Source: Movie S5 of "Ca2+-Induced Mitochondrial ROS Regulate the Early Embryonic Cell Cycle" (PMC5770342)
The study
The authors use fluorescent sensors in Xenopus laevis oocytes, eggs and early embryos to follow calcium and reactive oxygen species around fertilization or artificial egg activation, and test how the two are related and what they do in early development.

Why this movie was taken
It tests the role of external calcium in the response to activation. Mature oocytes (ovarian oocytes matured in vitro with progesterone) are activated by a laser wound, used to mimic pricking with a needle. The signal, shown in greyscale, is taken to be R-GECO, a genetically encoded sensor that is brighter when calcium rises; the movie's own caption does not name it. Left panel, labelled Control; right panel, labelled + EGTA: oocyte in calcium-free OR2 medium with 100 µM of the calcium chelator EGTA, transferred 5 min before activation. It is not clear whether the control medium contained calcium. The movie opens with a text card. Frame interval and scale are not given.

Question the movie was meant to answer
How does calcium in a mature oocyte behave after a laser wound, where and when does it change, and does this differ when external calcium is removed?

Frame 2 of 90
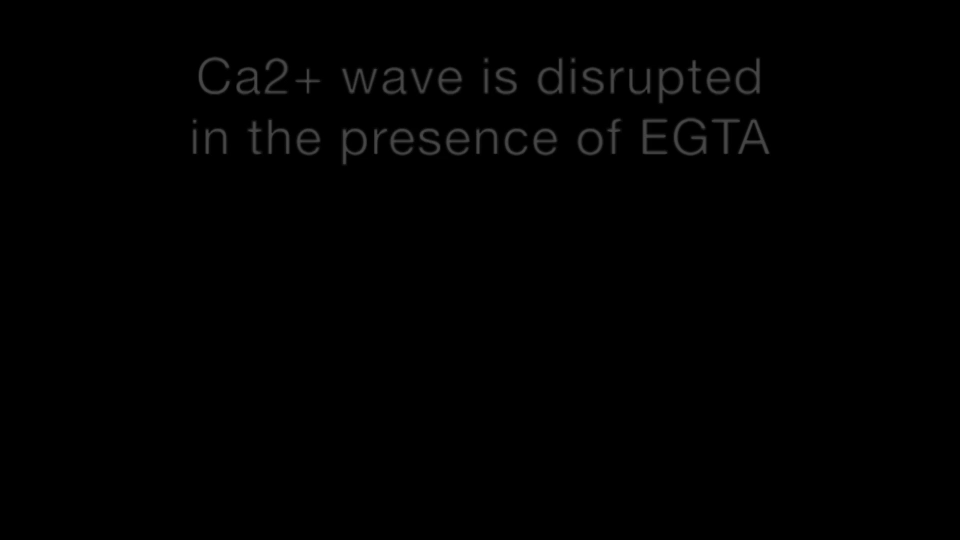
A progesterone-matured Xenopus oocyte is a very large cell held at metaphase II, waiting for a calcium rise to release it. From other work, its cortex is packed with endoplasmic reticulum carrying IP3 receptors, with cortical granules docked beneath the plasma membrane. Sperm entry, or a prick, raises calcium locally. Calcium and IP3 then prompt neighbouring receptors to open, so release spreads as a regenerative wave across the egg within minutes. That wave triggers granule exocytosis, cortical contraction and, through CaMKII and calcineurin, destruction of cyclin B and exit from meiosis.

A laser wound stands in for the prick here. It should open the membrane, letting in any external calcium before the hole reseals. EGTA outside the cell removes that inflow while probably leaving the internal stores largely loaded, so the comparison asks whether entry is needed to start the wave, to sustain it, or also to heal the wound. R-GECO, the presumed sensor, would report each calcium rise as brightening.

Neither oocyte is visible yet, so resting calcium cannot be judged. The frame holds only the title card, which states the authors' conclusion that EGTA disrupts the wave; the recordings still have to show how.

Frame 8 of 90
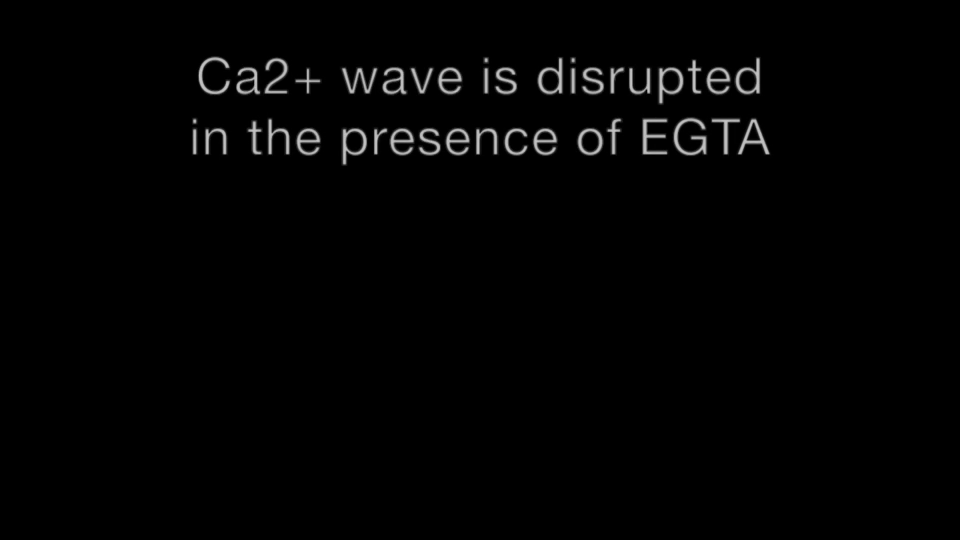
Neither oocyte has come into view, so this interval says nothing yet about calcium at rest or after wounding; only the title card has grown clearer, and that brightening is not a sensor signal.

The card's word "disrupted" leaves several outcomes open. If entry through the wound is needed to push the cortical stores past threshold, the EGTA-treated oocyte should show little or no rise. If entry only helps sustain release, a wave should start at the wound and then fade, slow or stall partway. If the stores alone suffice, the wave should cross normally and any difference should stay near the wound. A further possibility is that calcium-free medium impairs resealing, since in other work Xenopus oocytes need external calcium to close membrane wounds; a lasting leak could then alter the signal for reasons other than a lost trigger.

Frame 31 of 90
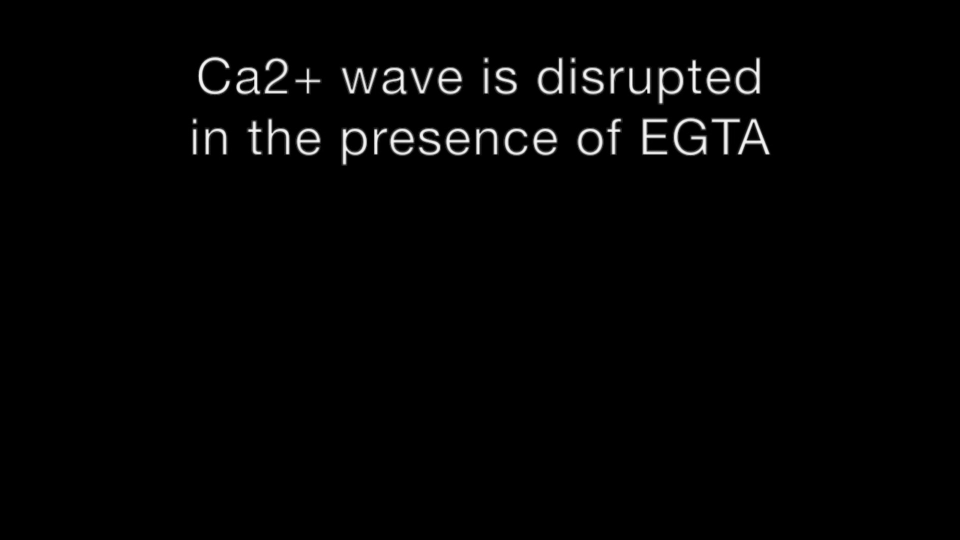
Neither oocyte has been shown through this interval, so there is still no evidence about resting calcium, the wound or a wave; only the title card is on display, and its elapsed frames do not count as biological time.

One point will matter once the recordings start. The EGTA-treated oocyte has spent 5 min in calcium-free medium before wounding. EGTA does not readily cross the plasma membrane, so it should act mainly outside the cell. Stores could still lose some calcium that is not replaced, but maturation limits this traffic: in other work, Xenopus oocytes take their plasma-membrane calcium pump inside and shut down store-operated entry as they mature (PMC4227238, PMC3227640). Five minutes is therefore probably too short to empty the stores of so large a cell, though the movie cannot measure their content directly. A weak response could reflect lost entry or, less likely, partly depleted stores. Any brightening that spreads as a sharp front far from the wound despite EGTA would argue that the stores can still relay release.

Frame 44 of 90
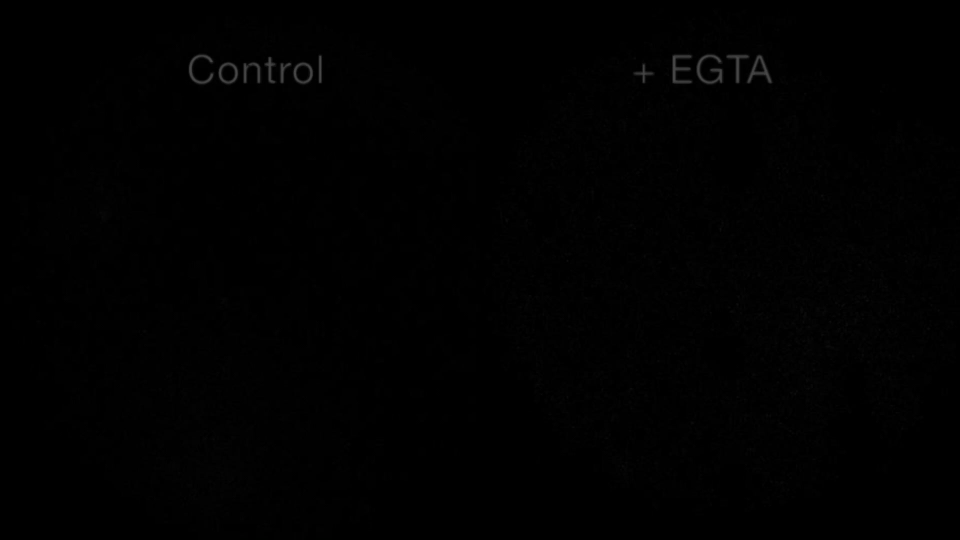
Both oocytes now come into view, and neither shows a calcium wave: the presumed R-GECO signal is very faint across each cell, with no bright front. This fits the resting state, in which pumps hold calcium in the endoplasmic reticulum. From other work, free calcium in the unfertilized Xenopus egg is about 200 nM and rises above 1 µM after fertilization (PMC4227238); export across the plasma membrane probably contributes little, because its calcium pump is taken inside during maturation. Only the labels are fading in, so later brightness can be compared with this resting level within each oocyte, though not between treatments, whose display scaling is unknown.

The control has a diffuse, slightly brighter region on one side, a small brighter spot with a weak halo elsewhere, and a faintly brighter arc along part of its rim. The EGTA-treated oocyte is grainy, with a few darker patches. Uneven sensor or masking by cortical pigment could produce such patterns at rest. The spot might instead mark a wound, but only local brightening that then spreads would show that activation has begun there.

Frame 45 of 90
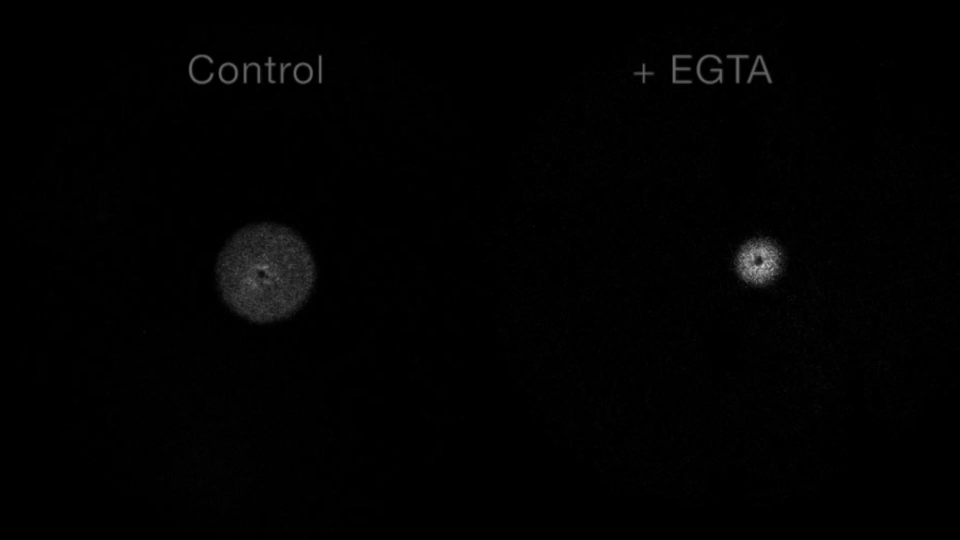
Both oocytes have now been wounded and are raising calcium around the injury. In each, the presumed R-GECO signal forms a round patch centred on a small dark hole, tens of times brighter than the same cortex at rest. The hole is probably where the laser destroyed cortex and sensor. The control's patch spans roughly a fifth of the visible cell's width and has a fairly even interior and a distinct edge, which suits regenerative release from the endoplasmic reticulum better than simple diffusion from the hole.

The EGTA-treated oocyte also responds, so removing external calcium did not abolish the initial rise. Internal stores are the likely source, perhaps opened directly by laser damage. Its patch is about half as wide but brighter, which could mean slower spread, later wounding or different display scaling; one frame cannot decide.

The earlier faint spot near the control's edge was not this wound, which lies well inside the visible face.

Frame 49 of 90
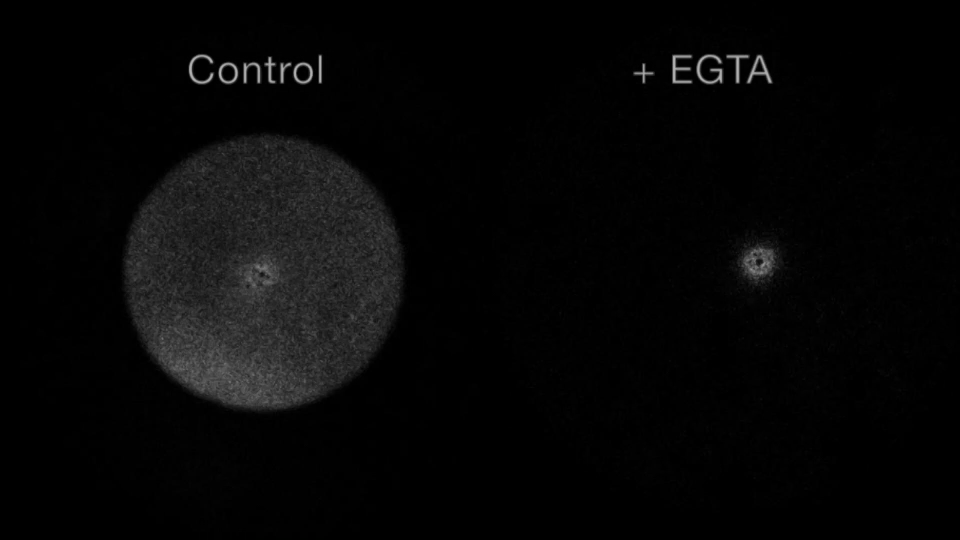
The control oocyte is now carrying a self-propagating calcium wave. Its front stays sharp and nearly circular as it moves away from the wound, and the patch almost triples in diameter. The radius grows by about the same amount at each new recorded image, whereas diffusion from a point would slow. This strengthens the case for relay release, probably through IP3 receptors in the cortical endoplasmic reticulum. Calcium stays raised behind the front, so release still outpaces uptake there. The brighter sector at one edge lies where the cortex was already slightly brighter at rest, so it probably has more sensor or less pigment rather than a higher calcium level.

The EGTA-treated oocyte keeps its strong rise at the wound. The bright core narrows to a ring around the hole and loses about a third of its brightness, so uptake and buffering are probably clearing calcium faster than it is released. At the same time a faint halo begins to creep outward from the core. It has no sharp edge and grades smoothly into resting cortex, as expected if calcium diffuses away without being relayed. This argues against slower spread or later wounding. The local rise apparently failed to recruit neighbouring stores, consistent with a need for entry, although partial store loss remains possible.

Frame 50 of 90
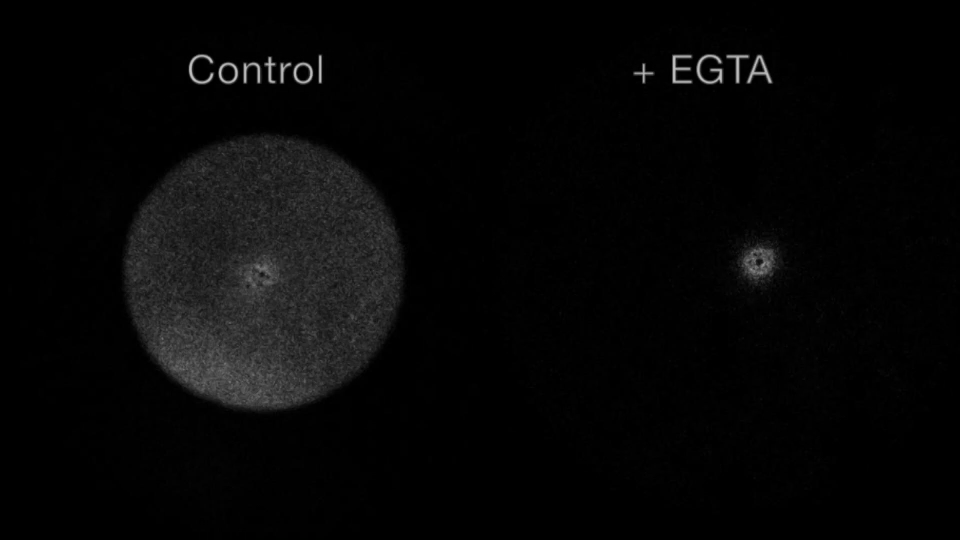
Neither oocyte visibly changed over this step. The control's wave front has not moved, and the EGTA-treated oocyte's ring and faint halo at the wound keep their size and brightness. Even the fine grain matches, so this is most likely the same recorded image shown twice, not a wave that has stalled.

The held view does suggest that the control's response has two parts. A small, brighter zone hugs its wound, about as wide as the ring in the EGTA-treated oocyte, and sits within the much larger, dimmer area already crossed by the wave. Damaged stores, and entry in the control, could raise calcium most there. Wounding could also gather or unmask the sensor: a wounded mature oocyte carrying mCherry, which does not sense calcium, also brightens about twofold beside its hole in another movie of this study. That could account for much of the control's brighter zone, but not for the EGTA-treated oocyte's far larger rise over rest. Only the control has a propagating part as well, so EGTA seems to spare a local rise while preventing its relay through the cortex. Brightness near the wounds cannot be compared between the panels, because their scaling is unknown.

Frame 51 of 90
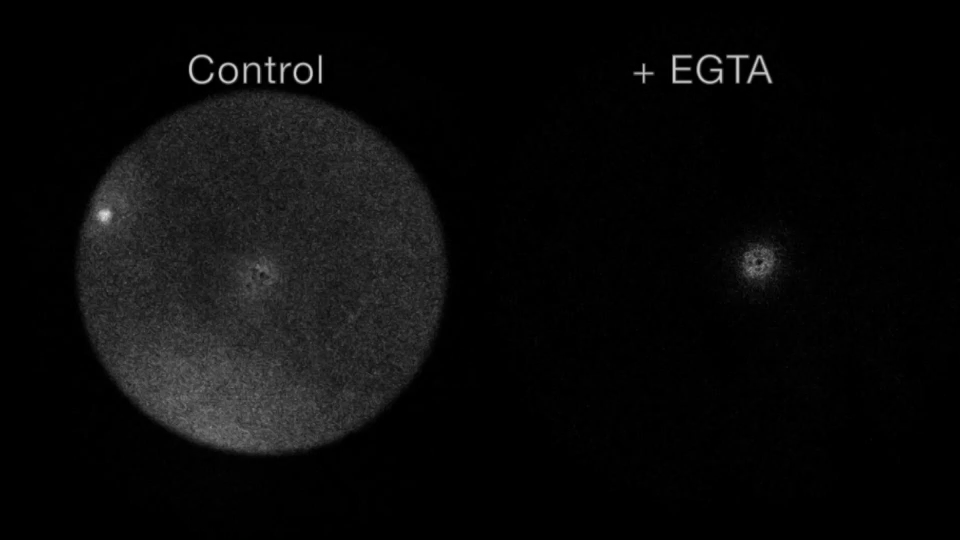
The control oocyte keeps relaying calcium release outward: its wave front is still sharp and nearly circular, and its radius has grown by about a third. This supports reading the previous held view as a repeated image rather than a stall.

Just inside the front, a small, very bright spot with a soft halo lights up as the wave arrives. It sits where the faint spot and halo were seen at rest, so it marks a pre-existing patch. The front does not bulge around it, so it is probably not a second source driving the wave. Calcium may be reporting through a patch with more sensor or less pigment, perhaps the pale animal-pole spot over the meiotic spindle, or an injection site. Locally stronger release also remains possible.

The EGTA-treated oocyte keeps its ring at the wound with little change, while the faint halo around it spreads a little farther with a smooth, graded edge. This looks like calcium diffusing from the local rise rather than release recruited from the surrounding cortex, most of which stays at its resting level.

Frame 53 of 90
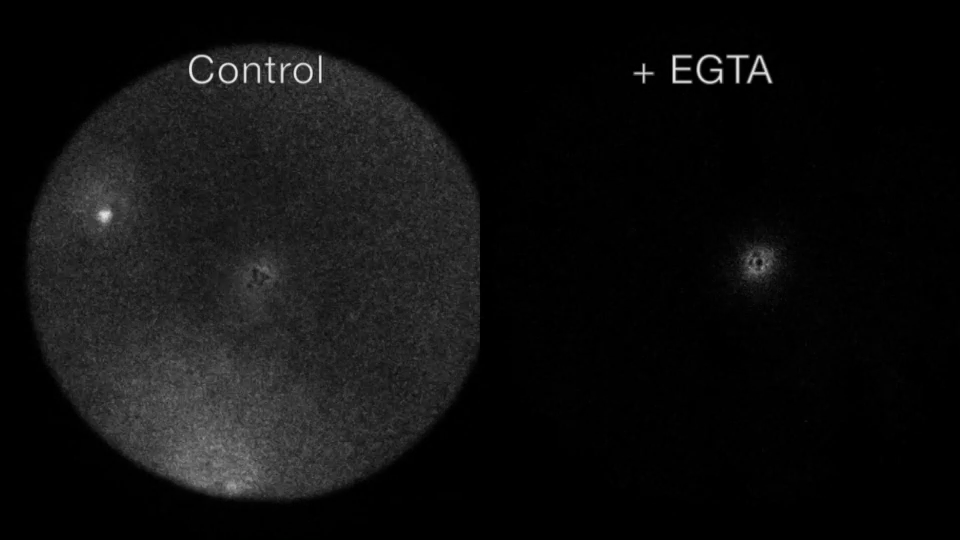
The control oocyte keeps relaying calcium release from store to store at a steady pace: its front advances by nearly the same distance as in the last new image, with no sign of the slowing expected from diffusion alone. The straight edge facing the EGTA-treated oocyte is the limit of the recorded view, not a cortical barrier.

The bright spot stays in place as the front moves well past it, and its halo now extends into newly recruited cortex. A second, smaller spot appears just inside the front in the brighter sector. The front does not bulge at either one, so both probably lie in patches with more sensor, less pigment or stronger local release. The single meiotic-spindle spot suggested earlier cannot explain both.

Calcium remains raised behind the front, although the region around the wound looks slightly dimmer, perhaps because uptake is starting to catch up. The control's wound has also changed from a neat hole to a jagged, lobed gap, so the damaged cortex is probably pulling apart before any closure. The EGTA-treated oocyte still shows a wound ring and a faint, slowly growing halo, with no relay.

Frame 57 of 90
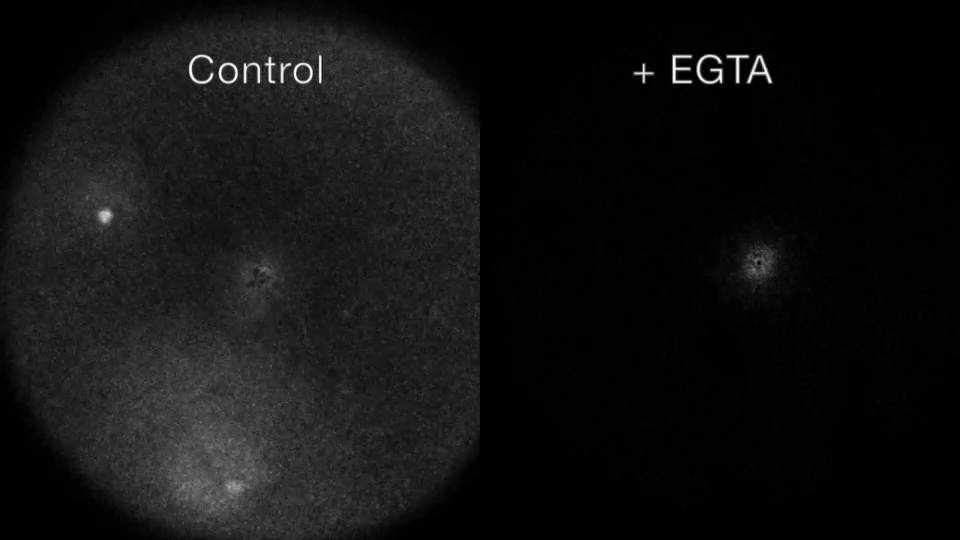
The control oocyte has now raised calcium across nearly all of the cortex in view. The front advances once more, then barely moves in the next new image and its sharp edge turns soft. It has probably reached the rim of the visible face, where the cortex curves away out of focus, so this looks like geometry rather than failed relay. Whether release continues around the far side cannot be seen.

Behind the front, the signal dims modestly but stays well above the dark background. This fits release slowing as IP3 receptors inactivate and pumps refill the endoplasmic reticulum, although sensor bleaching could contribute. Both spots stay in place, the second now well inside the recruited area, so they mark particular patches of cortex rather than moving sources.

The EGTA-treated oocyte keeps its strong calcium rise at the wound, while the faint halo has now reached nearly twice the original patch's radius. Each step outward is small beside the control's advance, so spread still looks like diffusion rather than relay. Its dark centre looks smaller, perhaps because the wound is narrowing or sensor is flowing back in, though a focus shift remains possible.

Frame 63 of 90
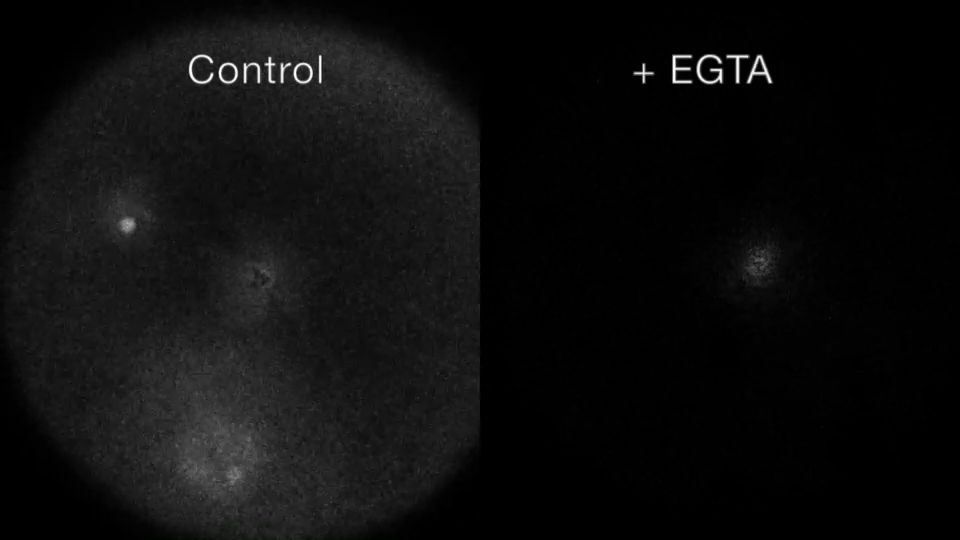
The control oocyte is now clearing calcium and has begun to contract its cortex. The presumed R-GECO signal falls by roughly a fifth to a third across most of the face. The broad region around the wound is darker than much of the periphery, but it was already dimmer when the wave crossed it and falls by a similar fraction, so its darkness does not show that calcium clears there first. Refilling of the endoplasmic reticulum is the likely route, since other work finds that mature Xenopus oocytes have internalized their plasma-membrane calcium pump (PMC4227238). An arc along one side of the rim falls least.

Both bright spots move toward the wound while the wound stays put. The one nearer the wound starts first and closes about 15% of its distance, mostly late in the interval; the other starts later and moves less. They therefore ride in the cortex. In other work, calcium drives actomyosin contraction toward the animal pole in activated eggs, and also around wounds; the centre here could be either.

The EGTA-treated oocyte's local core dims further and its dark centre becomes less distinct, while the faint halo widens slightly, still without relay. It offers no landmarks for judging contraction.

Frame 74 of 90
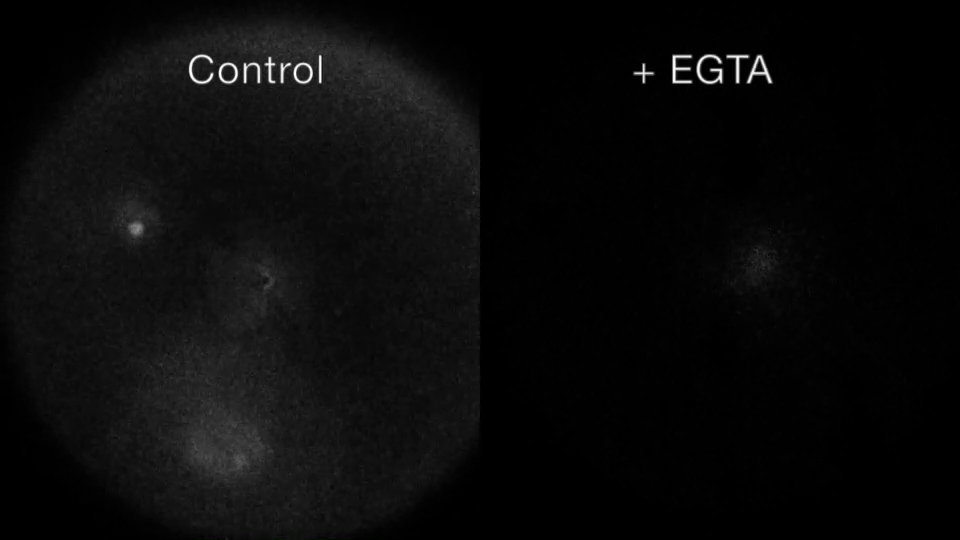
The control oocyte keeps clearing calcium while its cortical contraction slows to a pause. The two spots close similar shares of their distance to the wound, about 7 to 8%, nearly all early in the interval, then almost stop together and only begin to creep again at its end. The nearer spot had started moving earlier, in the order in which the calcium wave reached the two patches, which fits contraction trailing calcium. The shared pause, however, points to the whole cortex slowing at once; two landmarks are few.

The presumed R-GECO signal falls around the wound and along the rim near the farther spot alike, but an arc of rim on the side away from that spot hardly dims. Clearance spreading outward from the wound would not produce such a one-sided pattern. The arc may hold calcium longer, or contraction may be drawing paler, more sensor-rich cortex into view there.

The control's wound narrows from a jagged gap to a small notch with a brighter arc on one side. Actin-based ring closure, known in other wounded Xenopus oocytes, is a likely cause.

The EGTA-treated oocyte's bright core loses nearly half its height, leaving a broad haze that no longer spreads much and recruits no relay. Its dark centre is no longer resolved, but a weaker signal or lost focus could hide an open wound, so healing cannot be judged.

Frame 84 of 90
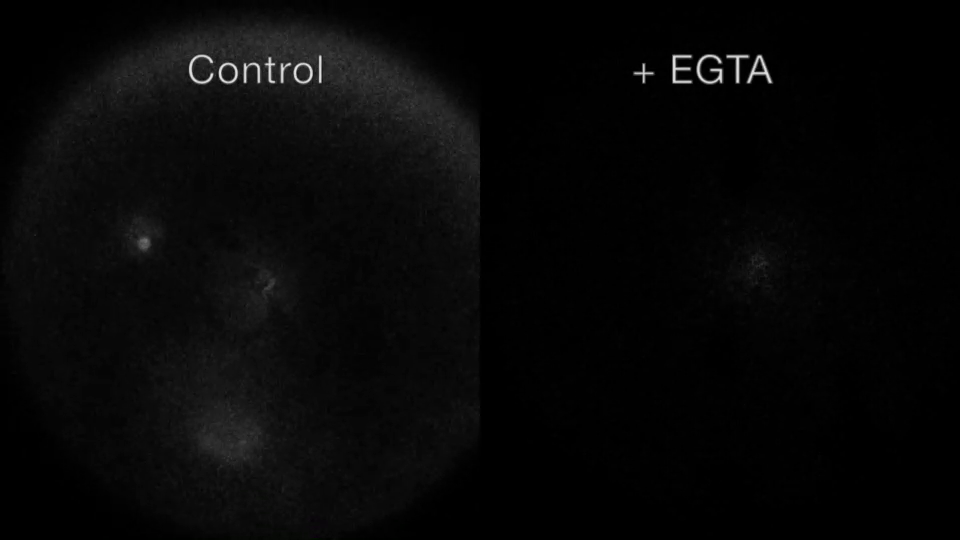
The control oocyte resumes contracting its cortex while its calcium falls towards rest. Both spots start moving again together, and the nearer travels almost as far as the farther one, each closing about a tenth or slightly less of its distance to the wound. A second bout shared by both patches fits contraction of the whole cortex better than a process simply following the calcium wave outward. The nearer spot's path also misses the wound by a wide angle, so the centre of contraction may lie off the wound, between it and the farther spot.

The presumed R-GECO signal now survives mainly in an arc along one side of the rim, the two spots and the wound. The arc has hardly dimmed, while the opposite rim has lost about half of its signal, as has the central zone. Clearing in the order of the wave's arrival does not explain this; contraction may be bringing paler cortex into view on that side, or calcium may linger there. The wound persists as a thin, curved bright seam, consistent with further closure.

The EGTA-treated oocyte's local rise is now a low haze with a weak core, still clearly above rest and with no relay in the visible cortex. It dims only slightly here. Only the labels are fading, so the remaining calcium signal can be read against earlier frames.

